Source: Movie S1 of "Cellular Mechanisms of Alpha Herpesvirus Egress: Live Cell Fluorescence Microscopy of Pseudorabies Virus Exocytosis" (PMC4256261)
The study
The authors film live pig kidney epithelial cells (PK15) infected with pseudorabies virus, to learn how newly made virus particles travel to the plasma membrane and leave the cell.

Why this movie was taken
It is the basic two-colour recording of the method. Cells are infected with PRV 483 and imaged 4.5-5 h after infection. Red is mRFP fused to the small capsid protein VP26; it is largely insensitive to pH. Green is pHluorin inserted in an extracellular loop of viral glycoprotein M; it is dim in acidic compartments and bright at neutral pH, as in the outside medium. Green can mark virus particles, particles without capsids, or membrane. Imaging is by TIRF, which shows only the few hundred nanometres of the cell next to the coverslip. Single merged panel, 390 frames; the matching figure covers 13 min, so about 2 s per frame (calculated). No clock or scale bar is visible in the two frames seen.

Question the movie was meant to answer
How do the green and red signals near the adherent cell surface change in position and brightness over time, and how do they relate to each other?

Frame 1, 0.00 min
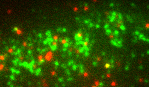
Late in infection, this pig kidney cell is exporting pseudorabies virus, and TIRF shows only the thin layer of cytoplasm and plasma membrane against the coverslip. From other work, capsids built in the nucleus enter the cytoplasm and bud into trans-Golgi or endosomal membranes carrying glycoproteins such as gM. Each virion then sits inside a transport vesicle, which motors carry along microtubules to the plasma membrane for fusion. mRFP-VP26 reports capsids whatever the pH, whereas gM-pHluorin is quenched in an acidic vesicle and should brighten abruptly when fusion opens the lumen to the neutral medium. The experiment therefore asks when and where a capsid gains a gM signal.

Egress seems already under way. Many VP26 puncta lack matching gM signal, as expected for virions in acidic vesicles, though unenveloped capsids would look the same. A few coincide with bright gM, notably one isolated spot, and are candidates for released virions still held at the surface. The largest VP26 body is probably several capsids clustered together. Most gM signal lies in capsid-free patches, so gM also reaches neutral-pH membrane without capsids, probably by exocytosis of capsidless particles or gM-bearing vesicles. One frame cannot show which structures are moving or fusing.

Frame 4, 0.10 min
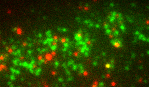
Capsids are now clearly moving through the cytoplasm beneath the membrane, while most gM patches stay in place. Within about 6 s, a smaller VP26 spot separates from the largest body, supporting the idea that it holds several capsids, though a passing particle could look similar. Another VP26 spot appeared briefly beside a gM patch and was gone by the next recorded frame, and one near the cell's sparse margin shifted and dimmed. Such speed fits vesicles carried by motors, with dimming probably marking movement out of the evanescent field.

A capsid has also arrived over a gM patch in the right-hand cluster. Because that gM was already bright, the overlap does not show fusion.

The isolated spot with both signals has hardly moved and remains bright, as expected for a released virion stuck to the surface. Two small gM spots beside capsids fade steadily, perhaps as gM spreads into the plasma membrane after earlier exocytosis; reacidification or departure remain possible.

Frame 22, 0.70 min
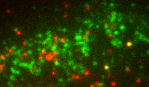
The cell has probably just released a virion. The capsid that overlapped the right-hand gM patch left it, while the patch stayed behind, confirming that this overlap was not fusion. What appears to be the same capsid then moved into the clear area beside the patch and stood almost still from 0.50 to 0.67 min, about 10 s, without gM signal. Within the next 2 s it became fully bright for gM while keeping its VP26. That order and abruptness are expected if the transport vesicle docked while acidic and then opened a fusion pore, neutralising the lumen and unquenching gM-pHluorin. Collision with a gM-bearing vesicle is less likely, as none was seen approaching.

Beside the largest VP26 body, gM flared at 0.47 min against a smaller capsid and faded within about 12 s, perhaps fusion with gM spreading into the membrane, but crowding makes this uncertain. Near the upper margin gM also flared at 0.37 min with no VP26 on it, then spread and faded within about 6 s, as expected for a vesicle carrying glycoprotein but no particle. Elsewhere a capsid travelled past gM patches without lasting association. The isolated spot with both signals stays nearly in place, still consistent with a retained virion.

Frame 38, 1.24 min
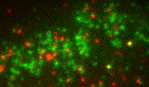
The cell has probably just exocytosed gM without releasing a capsid, in two different ways. At 0.94 min gM flared on the left flank of the central cluster, beside a gM-free capsid that had been nearly still for about 8 s, but the new gM spread into its surroundings within 2–4 s and the capsid then left that spot. From other work on this virus in PK15 cells, gM that spreads within seconds marks fusion of a glycoprotein vesicle, whereas gM that stays punctate without a capsid marks a light particle (PMC4959669). At 1.00 min a second gM spot appeared abruptly in a nearly empty area above the central cluster, with no VP26 at the site. It stayed compact for about 6 s, then lost roughly a third of its brightness as a faint halo spread, leaving a core. This suggests a light particle released together with some gM from the vesicle membrane.

A further gM flare between two capsids beside the largest VP26 body at 0.74 min also spread and faded, without a clear virion left behind.

The suspected released virion beside the right-hand cluster has kept both signals and stayed put for over 30 s. Such persistence favours exocytosis with retention at the surface over a chance encounter. Other capsids keep moving; one near the lower right margin has gM just beside it, but the offset leaves fusion unproven.

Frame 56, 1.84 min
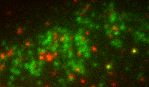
The cell keeps delivering gM without capsids, while the suspected released virion has begun to move. That virion stayed nearly still until about 1.54 min, then shifted away from the right-hand cluster over the next 18 s. Its gM and VP26 travelled together, so they probably belong to one particle rather than a capsid resting over fixed membrane. Lateral drift on the cell surface fits release, but transport in a neutral vesicle is possible, so its earlier immobility was weaker evidence than I suggested. The other isolated gM-VP26 spot remains in place.

Glycoprotein vesicles probably fused at several places. At the lower left margin gM flared at 1.60 min without VP26 and spread within about 4 s. Below the central cluster, a capsid settled over existing gM by 1.40 min; a separate capsid-free gM burst just above it at 1.77 min then broadened the surrounding patch, so the broadening need not come from that capsid. At the upper edge of the left-central cluster gM flared at 1.37 min beside faint VP26 and spread within about 6 s.

Another capsid paused beside the right-hand round gM patch, then disappeared without gaining gM, so pausing alone does not mean fusion. A capsid-free gM spot beyond the upper margin lit up at 1.57 min, jittered and vanished by 1.70; it had flashed at nearly the same place at 1.17, so a loosely held light particle swinging in and out of the evanescent field is more likely than fusion.

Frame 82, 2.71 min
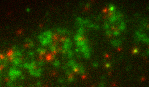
The cell has probably exocytosed more gM without capsids. At the top of the right-hand cluster, a compact gM spot appeared abruptly between 2.14 and 2.27 min and has lasted over 25 s. No VP26 coincides with it: faint VP26 lay nearby beforehand, but the bright capsid now beside it arrived later. Unlike the earlier event that dimmed and broadened, this gM stays concentrated, as expected if a capsidless particle were held at the surface, though a neutral vesicle is possible.

Two existing gM patches then brightened: the upper one in the central cluster by 2.57 min, rounding out by 2.71, and one at the lower left between 2.57 and 2.71. Their breadth suggests gM entering the plasma membrane, but background gM hides the exact sites.

Both gM-VP26 particles persist, and the one that drifted has largely settled again, so it may be loosely tethered at the surface. A capsid near the other remains separate and gM-free. Elsewhere, capsids appear briefly and leave without gaining gM, so most visits end without detectable exocytosis.

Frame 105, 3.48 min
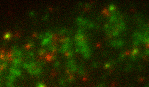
The cell has probably exocytosed another virion, in the clearest sequence so far. A capsid reached the sparse area at the far left by 2.84 min and only jittered in place for about 17 s without gM signal. Between 3.11 and 3.14 min, within 2 s, it became bright for gM in almost the same place, and both signals have stayed there since. This is expected if an acidic vesicle docked, then opened to the neutral medium while the virion stayed attached to the surface. No gM-bearing structure was seen approaching, which makes a chance encounter unlikely.

Other fusions in the same half minute delivered gM that did not stay compact. At 3.14 min gM appeared as a broad haze around a capsid beside the right-hand gM-VP26 particle and faded over about 10 s, while the capsid itself remained distinct and gM-poor. At 3.31 min a capsid newly arrived at the far-right edge coincided with a gM flash that lost its brightness in 2 s as the neighbouring patch brightened. At the lower margin gM flared at 3.48 min beside VP26 that had reached the edge of view seconds before, so a virion cannot be excluded there.

The patches that brightened earlier have dimmed, compatible with gM dispersing in the membrane; bleaching and slowly softening focus probably contribute. The compact capsid-free spot and both older gM-VP26 particles persist.

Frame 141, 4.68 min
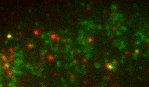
The cell keeps delivering capsids and gM, but focus, which had softened steadily since the start, was restored between 4.48 and 4.51 min with a small sideways jump, so the sudden general sharpening is not a burst of exocytosis. In focus, the broad gM patches resolve into many small puncta, probably membrane domains or small vesicles, so part of the earlier broadening and dimming was defocus.

The clearest exocytosis came before that, at 4.11 min. A large gM burst appeared between the central and right-hand clusters with no VP26 at its centre, lost two thirds of its peak within 4 s and nearly doubled in width as it did so. This is what a fused glycoprotein vesicle should look like as gM diffuses into the plasma membrane. A capsid passing beside it moved on without gaining gM. At the lower left margin gM also flared at 4.08 min, beside VP26 already there.

One change exceeds refocusing. The long-lived isolated gM-VP26 particle brightened about threefold when other retained particles only doubled, with a second gM spot and strong VP26 now against it. Another particle has probably joined it or fused there, but the jump hides the moment.

The far-left virion has kept both signals in nearly the same place for over a minute, supporting retention after release. The capsid-free spot atop the right-hand cluster remains dim even in focus, so it has lost gM signal or moved away.

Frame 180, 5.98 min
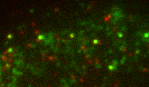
The cell has probably released several virions in just over a minute, its busiest stretch so far. At 4.85 and 4.88 min, capsids in the left-hand group and the central cluster gained bright gM. Both have stayed almost in place for over a minute, as expected for virions held at the surface.

The central cluster's left flank gives the clearest order: a gM-free capsid held nearly still for about 40 s, from 5.05 to 5.71 min, then lit up with gM within 2 s. This fits docking while acidic, then pore opening; its gM has since dimmed, leaving VP26 clearer. Capsids in the right-hand cluster and near the left-central gM patch probably did the same at 5.61 and 5.88 min. At the far right, a compact gM spot appeared at 5.78 without obvious VP26 and has stayed, probably a light particle.

Other fusions did not leave a bright particle. Strong VP26 reached the left-central patch at 5.35 min as gM burst and spread there, then left within seconds. At the top of the right-hand cluster, gM flared on a strong VP26 body at 5.81 and faded over about 8 s while the VP26 stayed, and a capsid-free burst beside it at 5.85 spread into the patch. These fit glycoprotein vesicles fusing, though capsids lay close.

The extra VP26 beside the long-lived particle had left by about 5.0, while the gM there stayed high, so that capsid probably did not bring the added gM.

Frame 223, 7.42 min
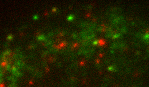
The cell has brought more capsids close to the membrane, but few have gained gM. Several strong VP26 spots reached the central region by 6.45 min, then regrouped and spread out again without lighting up, so most are probably still enclosed in acidic vesicles or lack envelopes. A large VP26 body now sits beside the virion released in the central cluster at 4.88 min. At 6.78 min gM flared on this body and was mostly gone within 6 s, while the VP26 stayed and the neighbouring virion's gM did not change. This suggests a vesicle fused there and its gM spread, but no capsid visibly kept gM, so the body is probably several capsids still inside.

The clearest exocytosis came at 7.19 min, when bright gM appeared within 2 s in the sparse area above the central cluster and stayed compact. VP26 there is faint at most, so this was probably a light particle held at the surface.

A gM-VP26 particle between the left-central and central gM patches had almost vanished by 6.22 min, by detachment or departure from the evanescent field, so gaining gM does not guarantee retention. In the upper-right patch, VP26 and compact gM moved together from 6.28 to about 7.1 min before fading, probably one particle already at neutral pH. The far-left virion persists, but it and several other gM spots have dimmed, perhaps through bleaching or gM dispersal.

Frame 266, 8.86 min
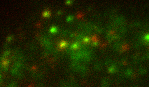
The cell has probably released another burst of virions, some from capsids that had gathered in the central region. Two gM-free capsids there gained bright gM within one or two frames, the left at 7.49 min and the right at 7.62–7.65, as expected for acidic vesicles opening to the medium, and their gM then held position for over a minute. So my suggestion that these gathered capsids might lack envelopes looks wrong for at least those two. The left one brightened again at 8.62, after more VP26 reached its side, perhaps a second fusion at the same site. At the far left a capsid held in place for at least 20 s lit up at 8.29, and gM appeared at 8.79 on one side of the large VP26 body, perhaps fusion of one capsid from it.

Two gM bursts carried no VP26 and spread within seconds: one in the sparse lower right area at 8.52, and one just below the central cluster at 8.72, which widened over about 4 s into the broad gM still seen there. Both fit glycoprotein vesicles fusing with the plasma membrane.

Near the upper margin, a capsid brightened gradually in both signals from 8.52 to 8.86, which fits closer approach better than abrupt fusion. VP26 at the top edge gave way to gM at 8.72. A compact gM spot appeared above the central cluster at 8.86 where a faint VP26 spot had been, so a virion is possible as well as a light particle.

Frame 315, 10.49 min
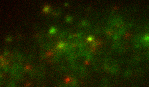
The cell has probably released another virion at an already used site, beside the large VP26 body in the central region. The gM spot there had dimmed by 9.69 min; VP26 pressed against it at 9.96, then compact gM brightened sharply by 10.23 and has stayed. This order fits a second acidic vesicle opening nearby, with the virion held at the surface, though crowding hides which capsid fused.

Of the two capsids that lit up together earlier, the right one's gM spread and faded into its surroundings by 9.96, while the left one persists but is dimmer. Released particles thus appear to lose signal at different rates, through gM dispersal or detachment, with general bleaching likely contributing.

At the upper margin, the gM-VP26 particle drifted outward, and a smaller neighbour gained both signals by 9.39 before nearly vanishing. Broad gM brightened in the upper-right patch by 9.69 without a clear capsid source.

Below the centre, strong VP26 spots came and went without gM brightening clearly on them, so more capsids visited than detectably fused.

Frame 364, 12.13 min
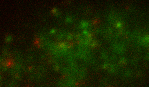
The cell has probably released light particles, just above the central cluster. At 10.69 min gM appeared within 2 s over a previously faint patch without obvious VP26. It stayed compact and nearly as bright for about 25 s, as expected for a capsidless particle held at the surface rather than gM spreading into the membrane; its later loss came as focus softened. Just below it, a smaller capsid-free gM spot appeared at 11.03–11.06, stayed compact and bright until about 11.6, then faded, so it may be another light particle or a neutral vesicle.

Glycoprotein vesicles probably fused in the area below the right-hand cluster. Two gM bursts without VP26 at their centres, at 11.36 and 11.63 min, spread and lost most of their brightness within about 4 s.

In the upper-right patch, a spot with both signals emerged by 10.76 and has reappeared at the same place despite fluctuating gM, probably a retained virion, though its earlier capsid is hard to trace.

The virion beside the large VP26 body, which I took as retained, dimmed from about 10.9 but could still be made out until about 11.9, so it stayed for roughly 2 min. Strong VP26 joined the left-central site at 10.59 and had dispersed by 10.8 without a rise in gM, so a fusion there is not supported. Strong capsids now toward the left remain gM-free.

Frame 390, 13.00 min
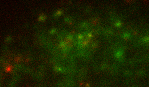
The cell is still exporting gM and virions as the recording ends, with another burst in under a minute. In the central cluster, gM flared at 12.26 min, stayed nearly as bright for about 8 s, then broadened and lost most of its intensity by 12.87. This fits an acidic vesicle opening and gM spreading into the plasma membrane. VP26 lay beside the core, so whether a capsid was released is uncertain.

Just beyond it, a weak VP26 spot gained gM by 12.43, peaked around 12.70 and kept both signals, probably a retained virion. Below the cluster a compact gM spot with faint VP26 at most appeared at 12.47 and has stayed, perhaps a light particle. Near the upper margin, two particles brightened in VP26 and gM together from 12.83 on, so closer approach explains them better than fusion. Two gM spots appeared at the right only in the last frame: the larger has no VP26, perhaps capsidless exocytosis, while the smaller has a faint capsid at its edge. Their fate is unrecorded.

The far-left virion, though dim, has stayed for nearly 10 min without a detectable gap, strong support for surface retention. The gM-free capsids near it left by 12.87 without detectable fusion.

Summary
At 4.5–5 h after infection, about when pseudorabies virions begin to leave cells (PMC4664988), this cell carries capsids to its adherent surface and probably releases virions, light particles and free gM by exocytosis. VP26 reports capsids; gM-pHluorin should brighten when an acidic vesicle opens to the neutral medium. From the start, capsids without gM moved through the TIRF layer, and most left without gaining gM. Probable virion releases came at 0.70 and 3.14 min, in a cluster from 4.85 to 5.88, at 7.49–7.65, 8.29 and 8.79, and at 9.99 and about 12.4 min. Capsid-free gM took two forms. Some spots appeared abruptly and stayed compact, near 2.24, 5.78, 7.19 and 10.69 min, as expected for light particles. Others burst and spread within seconds, near 1.60, 1.77, 4.11, 5.85, 8.52, 8.72, 11.36 and 11.63 min, as expected for vesicles delivering glycoprotein to the membrane. Some particles kept both signals in place, notably the far-left one for nearly 10 min, whereas others drifted, faded or vanished. The early gM patches gave way to dimmer, more diffuse gM, but bleaching and focus that softened, was restored at 4.5 min and softened again prevent a firm conclusion.

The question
The movie answers this well for isolated particles. VP26 mostly changes position: capsids arrive, pause and leave. gM mostly changes brightness: it rises within one or two frames, about 2–4 s, then either stays compact or spreads and fades within seconds. In the best cases a nearly still, gM-free capsid gains gM almost in place and the two signals then stay together, as expected for virion fusion; the clearest are at 0.70, 3.14, 4.88, 5.75 and 7.49 min. gM without VP26 sorts into persistent spots and spreading bursts, matching the classes described for this virus in PK15 cells (PMC4959669). Overlap alone proved misleading at 0.10 min, crowding leaves other pairings uncertain, and pH was not measured directly.

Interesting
First, capsids stood nearly still before gM brightened: about 10 s at 0.70, 17 s at 3.14 and 40 s at 5.75 min. A herpes simplex capsid in fibroblasts also waited about 18 s (PMC10883806). This could be vesicle tethering or priming. I am fairly sure of the pause, but not of its cause, since another capsid paused and left. Test: measure dwell times with labelled Rab or exocyst proteins, then deplete them.

Second, probable releases recurred in and around the central cluster, including beside the large VP26 body at 8.79 and 9.99 min. This could mark preferred sites or simply frequent delivery. Confidence is low, because earlier work found exocytosis of this virus largely uniform over the adherent surface of PK15 cells (summarised in PMC10883806). Test: compare fusion maps with capsid density and labelled microtubule ends, then depolymerise microtubules.

Third, particle fates differed: the far-left virion stayed nearly 10 min, while the one released at 5.75 faded within about a minute. A capsid-free gM spot beyond the upper margin also vanished and returned repeatedly near one place, probably a loosely held light particle. Tethering strength may vary, or trapping against the coverslip may hold some. I am confident of the difference, not its cause. Test: flow medium over the cells, or disrupt candidate tethers.

